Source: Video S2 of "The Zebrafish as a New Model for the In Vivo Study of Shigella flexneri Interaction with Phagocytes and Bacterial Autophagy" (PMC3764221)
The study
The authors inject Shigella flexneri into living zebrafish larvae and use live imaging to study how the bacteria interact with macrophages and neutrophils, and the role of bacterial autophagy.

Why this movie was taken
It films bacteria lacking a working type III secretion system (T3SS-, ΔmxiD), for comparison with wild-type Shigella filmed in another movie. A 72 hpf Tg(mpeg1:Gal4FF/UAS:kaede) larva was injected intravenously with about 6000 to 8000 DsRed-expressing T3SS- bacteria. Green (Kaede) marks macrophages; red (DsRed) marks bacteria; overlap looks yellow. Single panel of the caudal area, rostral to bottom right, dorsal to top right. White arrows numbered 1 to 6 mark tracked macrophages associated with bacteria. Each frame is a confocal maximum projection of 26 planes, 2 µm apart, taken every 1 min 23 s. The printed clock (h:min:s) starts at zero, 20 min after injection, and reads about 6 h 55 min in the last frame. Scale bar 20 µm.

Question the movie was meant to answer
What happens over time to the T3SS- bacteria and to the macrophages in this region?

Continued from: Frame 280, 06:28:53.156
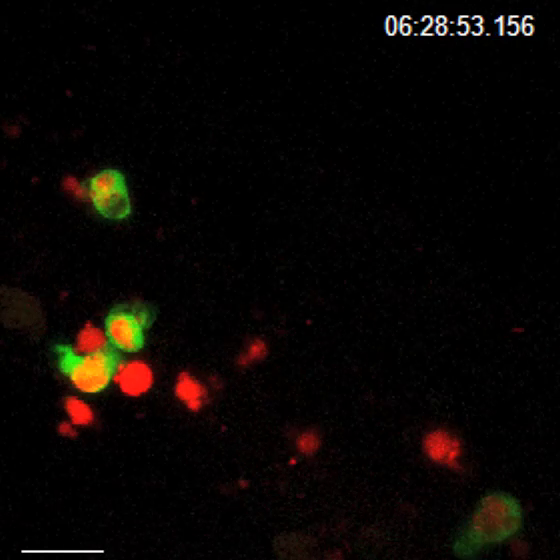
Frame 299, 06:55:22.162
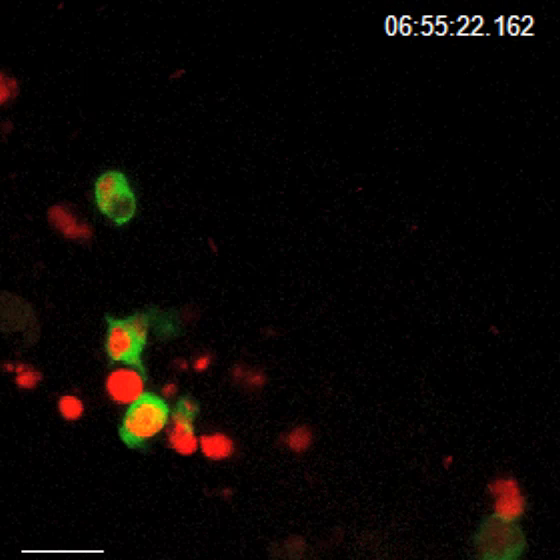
Most T3SS- bacteria have left the blood, and the surviving loaded macrophages are still motile at the end. The newcomer beside macrophage 1 rounds up, then crawls about 18 µm rostrally past a bright Kaede-negative sphere. They overlap at 6:37 and 6:47, but the sphere ends outside, wedged between the two macrophages, so contact again does not become engulfment. The newcomer also reaches a process onto a rostral DsRed body at 6:47. By 6:55 a Kaede patch remains against such a body, perhaps another macrophage or a shed fragment. Macrophage 1 spreads faint lamellae, unless they belong to an underlying cell.

Macrophage 2 keeps its weaker compartment as DsRed bodies come and go. Macrophage 6 shifts ventrally and dims, with a DsRed cell, probably a neutrophil, against it from about 6:41.

Over seven hours, macrophages 1, 2 and 6 survive, 4 fragments, and 3 and 5 leave their sites rostrally after retracting or shedding much of their Kaede-rich cytoplasm, probably dying. No bacterial outgrowth is visible, favouring containment, but persistent DsRed cannot prove killing.

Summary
Blood-borne T3SS- bacteria are removed by phagocytes in the tail, where macrophages take up heavy loads early and then carry them for hours. At 0:00, 20 min after injection, macrophages 1–6 are already loaded while free bacteria crowd both vessels. Bacteria thin steadily, are largely cleared by about 1:14 and nearly gone by 2:01; trapping elsewhere may contribute. From 0:40, DsRed-dominated cargo appears in cell 3 and later in the others, with Kaede at the rim, probably as phagosomes merge or pack together. Kaede-negative loaded bodies become prominent by 1:14 and are most numerous from about 3:30 to 5:00. Many crawl and are probably neutrophils; others may be macrophage remains.

Three of six tracked macrophages are lost. Macrophage 3 appears to shed Kaede-rich cytoplasm (1:55–2:01), comes loose and travels rostrally out of view by 2:12. Macrophage 4's Kaede draws away from its cargo and it fragments (3:02–3:15). Macrophage 5 contracts from 3:48 and is gone by 3:57. Macrophages 1, 2 and 6 continue reshaping, and 1 probably engulfs another body around 5:44–6:02. At 6:55 these three retain Kaede, and no bacterial outgrowth is visible.

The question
The movie answers this partly. For the bacteria, it clearly shows free T3SS- bacteria leaving the local blood (0:00, 0:40, 1:14, 2:01) and persisting DsRed within or against cells, without visible outgrowth by 6:55. This favours containment; killing is unproven, because DsRed can outlast bacterial viability.

For the macrophages, outcomes are mixed. Cells 1, 2 and 6 probably survive, although crowding makes late identities less certain. Cell 4 very probably dies; 3 and 5 probably do, but either could have detached alive. In the companion wild-type movie all five tracked macrophages abruptly lose their cytosolic reporter in place between about 2:04 and 4:42, leaving granular bacteria. No tracked cell here shows that sudden loss in place, and half remain. This fits a T3SS contribution to macrophage death, but it compares one larva each, with different reporters and doses. In other work, larvae given ΔmxiD bacteria in the hindbrain survive almost without exception (PMC5507465), and macrophage death in this model is described as strictly T3SS-dependent (PMC5894947), so the losses here need explaining.

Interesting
1. Many loaded phagocytes lack Kaede. They crawl, stretch and cluster around macrophages (2:34–3:30, 5:09, 6:28). I am fairly confident that some are neutrophils, which in zebrafish take up both Shigella and macrophage debris (PMC5507465), but mosaic Kaede expression or debris could explain others. Test with a neutrophil reporter, a second macrophage reporter and a membrane-integrity dye.

2. Macrophages 3 and 4 separate from their Kaede-rich cytoplasm, and their cargo then moves away, despite carrying T3SS- bacteria (1:55–2:12, 3:02–3:15); macrophage 5 may follow the same course (3:48–3:57). Overload or another bacterial factor could cause this; death is likely for 4, less certain for 3 and 5, and the cause is unknown. Test with caspase and membrane-integrity reporters, graded doses, and killed bacteria or inert beads as cargo.

3. Macrophage cargo shifts from strong Kaede overlap to DsRed-dominated compartments, and weaker ones appear later (0:40, 1:14, 4:20, 6:55). Phagosome fusion and slow digestion could explain this; my confidence is moderate to low, and macrophage 6's late fading involves Kaede as well as DsRed, which suggests depth or shape instead. Test with membrane and acidity reporters, plus a bacterial viability reporter, at higher axial resolution.

